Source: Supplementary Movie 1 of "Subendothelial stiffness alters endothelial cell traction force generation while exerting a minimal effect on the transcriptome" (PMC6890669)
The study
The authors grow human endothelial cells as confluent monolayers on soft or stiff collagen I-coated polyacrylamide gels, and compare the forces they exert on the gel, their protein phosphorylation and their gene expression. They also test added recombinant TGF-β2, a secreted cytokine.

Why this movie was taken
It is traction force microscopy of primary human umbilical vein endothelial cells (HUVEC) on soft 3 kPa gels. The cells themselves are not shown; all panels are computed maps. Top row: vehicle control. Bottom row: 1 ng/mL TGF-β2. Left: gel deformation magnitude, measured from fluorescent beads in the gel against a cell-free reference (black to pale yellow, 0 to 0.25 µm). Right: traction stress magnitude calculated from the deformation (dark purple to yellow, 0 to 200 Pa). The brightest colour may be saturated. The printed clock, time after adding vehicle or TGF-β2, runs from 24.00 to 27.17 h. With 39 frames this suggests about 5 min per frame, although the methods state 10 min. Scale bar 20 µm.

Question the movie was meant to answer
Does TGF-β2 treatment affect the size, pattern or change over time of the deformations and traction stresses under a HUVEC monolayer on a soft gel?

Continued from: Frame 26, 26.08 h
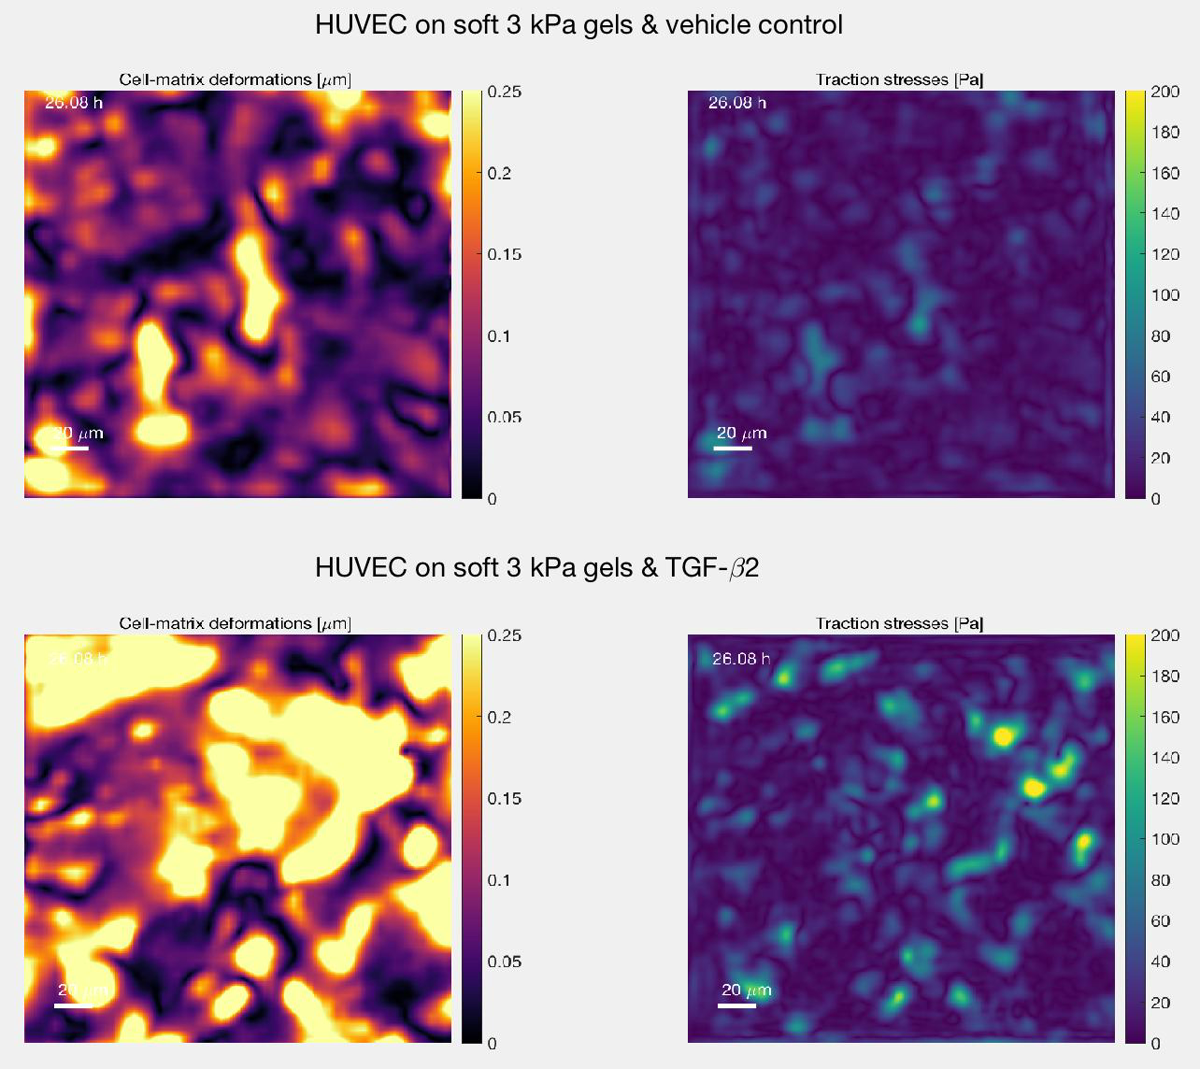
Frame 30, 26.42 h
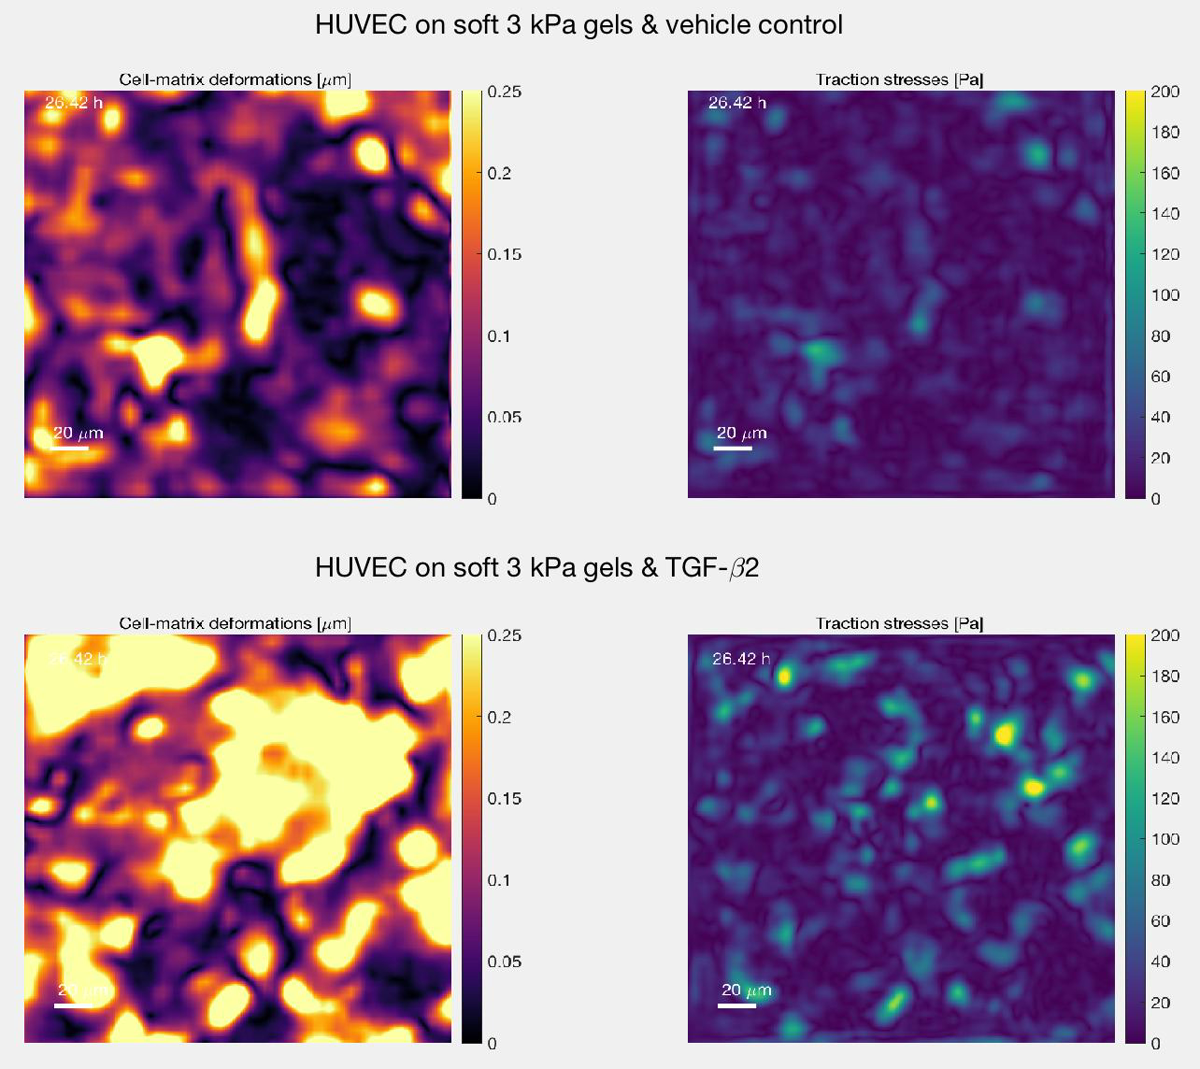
The control cells disengage one end of their lower-left contractile area while tightening the other, and start pulling at new sites on the right. The elongated strain splits by 26.25 h; its lower part then shrinks to a remnant within 10 minutes, while the upper part compacts and its traction rises from about 80 to roughly 145 Pa at 26.33 h before easing slightly. Two right-hand sites pass 0.25 µm, the upper one reaching about 120 Pa. New adhesions and myosin bundles probably form there, though cells moving or stretching remain possible. Part of the central site also relaxes, so the concentration into two areas was brief. Across the field, strained area reaches its lowest so far around 26.33 h, so the new sites only partly replace what was released.

The TGF-β2 cells keep the two dominant foci saturated and in place, but the smaller focus beside them falls to about 150 Pa and the right-edge one to about 160 Pa. The upper-left focus meanwhile climbs to about 200 Pa and a corner focus to about 175 Pa. The central strained areas fuse, largely filling the less deformed gap, with only moderate traction there. That favours strain spreading from surrounding pulls, probably as opposing pulls cancel less.

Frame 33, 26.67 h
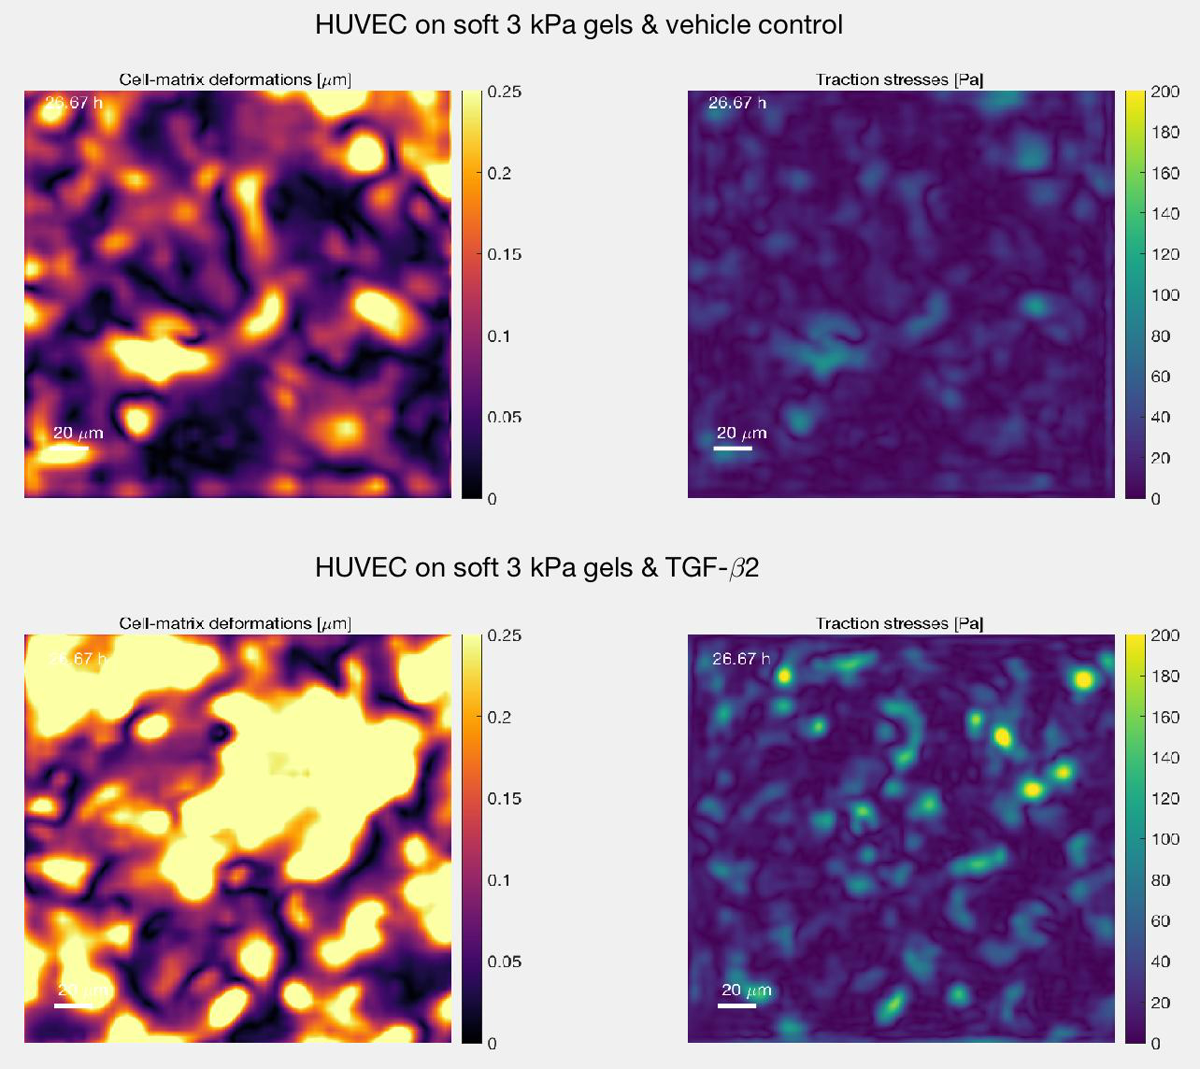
The control cells re-grip the gel at new points without a lasting gain in pull. Below the main lower-left site, one small contact lets go while another takes up load about 20 µm away within 5 minutes, too far and fast for HUVEC crawling. Adhesion release and fresh engagement, or a switch in which adhesions carry tension, is more likely. The main site spreads sideways over the same 5 minutes and its traction eases to about 100 Pa by 26.67 h, so load may be shared among more adhesions, or the site may be starting to slip. The upper-right site rises to about 135 Pa at 26.50 h, then eases to about 80 Pa.

The TGF-β2 cells keep both dominant foci saturated and in place, but each has contracted to a smaller core, while the upper-right corner focus climbs into saturation. Below the upper-left focus a new one appears, rising from about 25 to 120 Pa. In contrast, the right-edge focus falls to about 95 Pa and the central focus to about 140 Pa. The gap in the broad strained area nearly vanishes in the last 5 minutes, with a focus of about 140 Pa on its rim but none saturated inside. That keeps elastic spread from surrounding pulls likely, with less opposition as the central focus weakens.

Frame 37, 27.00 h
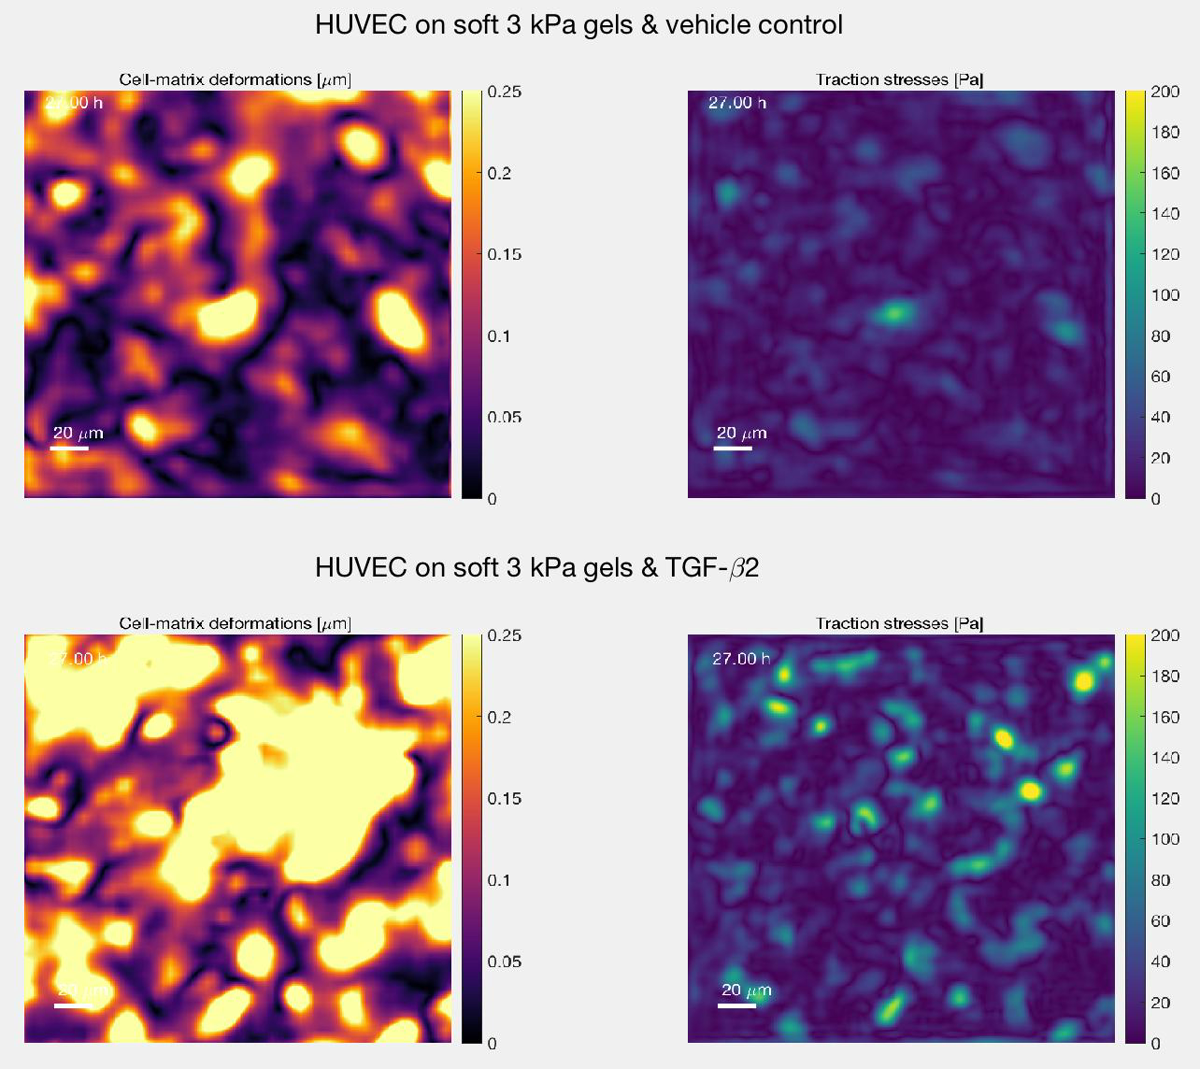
The control cells release their main lower-left site and build their strongest pull of the past hour near the centre. The lower-left strain holds for 5 minutes, breaks into spots within the next 5, then fades, so its earlier sideways spread was probably the start of release rather than lasting load sharing. A right-hand site meanwhile enlarges and holds. The central site first weakens. Strain then reappears about 15 µm to its left and compacts, and its traction jumps from about 80 to about 150 Pa in the last 5 minutes, close to but below the peaks of 24.83 to 24.92 h. Cells have probably engaged new adhesions and then contracted rapidly through myosin. Load may have transferred from the failing site, though timing alone cannot show that.

The TGF-β2 cells keep the dominant foci and the corner focus saturated, and traction averaged over the field climbs by about 8%, so the layer as a whole is pulling harder. The upper-left focus stays above 185 Pa while the one below it strengthens from about 120 to 190 Pa, so for now force is added rather than exchanged between them. A small gap reopens in the broad strained area, so its closure was brief.

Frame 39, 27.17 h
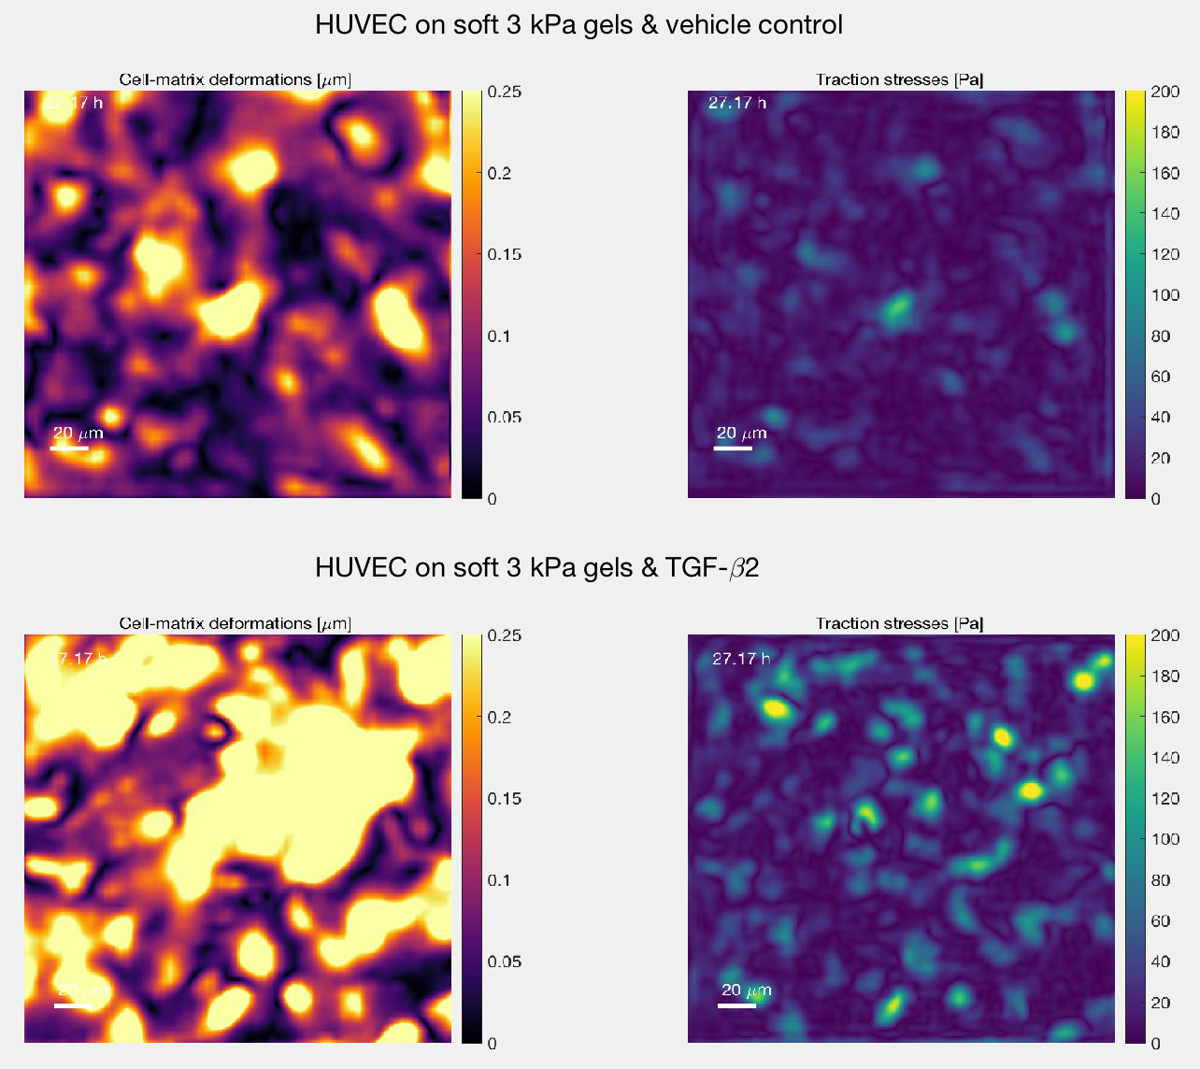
The control cells build one more contractile site and let go of another, while the TGF-β2 cells shift force between neighbouring foci. In the control layer, a faint strained band left of centre gathers into a patch above 0.25 µm within 10 minutes, with traction reaching about 75 Pa. The upper-right site holds for 5 minutes, then shrinks. The central focus dips and returns to about 145 Pa, probably through fluctuating myosin tension on surviving adhesions.

Under TGF-β2, the upper of the paired upper-left foci falls from about 190 to 140 Pa as the lower one saturates. The lower one had nearly reached that level before its neighbour eased, so load exchange is possible but not needed to explain its rise. The smaller focus beside the dominant pair weakens, while the dominant foci and the corner focus stay saturated.

Over these three hours both layers remodelled locally, but the TGF-β2 layer pulled harder throughout and kept two of its initial strongest foci, while the top and lower-right ones faded. Its traction map still resembled itself after an hour, whereas the control map was almost fully redrawn. This fits sustained contractile reinforcement, although single fields cannot exclude sampling differences.

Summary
HUVEC grip collagen through integrin adhesions and pull with actomyosin, so the elastic gel deforms and recoils as adhesions load and release. From 24.00 h the control monolayer pulled weakly at scattered sites. Its foci reached about 165 to 170 Pa at 24.83 to 24.92 h, then the layer relaxed: average traction fell by about a third, from 17.6 to 12 Pa, by 26.25 h, and the area strained to 0.25 µm or more fell from about 12% to 3% of the field. Recovery was slight, although a central site reached about 150 Pa at 27.00 h. Control traction therefore moved around and declined.

The TGF-β2 monolayer already pulled harder at 24.00 h, with saturated foci and strained areas tens of micrometres wide. Two upper-right foci stayed saturated within about 6 µm of their starting positions, although they grew and later shrank. Other sites turned over: the initially saturated top focus and the lower-right focus weakened, and corner and upper-left foci newly saturated. Strained area dipped from 27% to 21% of the field by about 25.3 h, then rose to 32%, and average traction ended at 26 Pa against 23 Pa at the start. Reinforced adhesions and myosin activity probably sustain this pull, but neither was imaged.

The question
Partly answered. The TGF-β2 layer shows larger deformations and tractions in every frame: its peaks reach or exceed 200 Pa, while control peaks stay at or below about 170 Pa, and its average traction is 1.3 to 2 times higher. The pattern also differs, with broad merged strain against isolated patches; 24.00, 25.75 and 27.17 h show this best. Change over time differs too. Traction maps one hour apart correlate at about 0.7 under TGF-β2 and 0.14 in control; the contrast remains (0.63) without the dominant foci. The companion movie on stiff gels also shows larger deformation with TGF-β2, which supports the direction, but there the difference in map persistence is smaller, so longer-lived patterns may not be a general effect. With one field per condition, no pre-treatment map and saturated scales, the movie cannot establish causation or effect size.

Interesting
First, two TGF-β2 foci persisted while neighbouring sites came and went. They could be matured adhesions held by steady myosin tension. I am confident they persisted, but not of the cause. Imaging labelled paxillin with traction, then adding a ROCK inhibitor, would test it.

Second, strain nearly filled the central TGF-β2 gap by 26.67 h with no saturated traction inside, only a focus of about 140 Pa on its rim. Several cells may have pulled the gel in a shared direction, or opposing pulls may have weakened; elastic spread alone could suffice. Confidence is moderate. Displacement vectors with labelled VE-cadherin, before and after junction disruption, would separate these.

Third, one upper-left TGF-β2 focus rose from 26.50 h to saturation about 19 µm from an already strong one, which stayed above 185 Pa until 27.00 h and only then faded to about 140 Pa. Load passing through a shared actin bundle, or between cells, is possible, but most of the rise came before the fall, so independent changes fit at least as well. Confidence is low. Correlating many neighbouring pairs against randomised pairs, then laser-cutting labelled actin bundles, would test it.

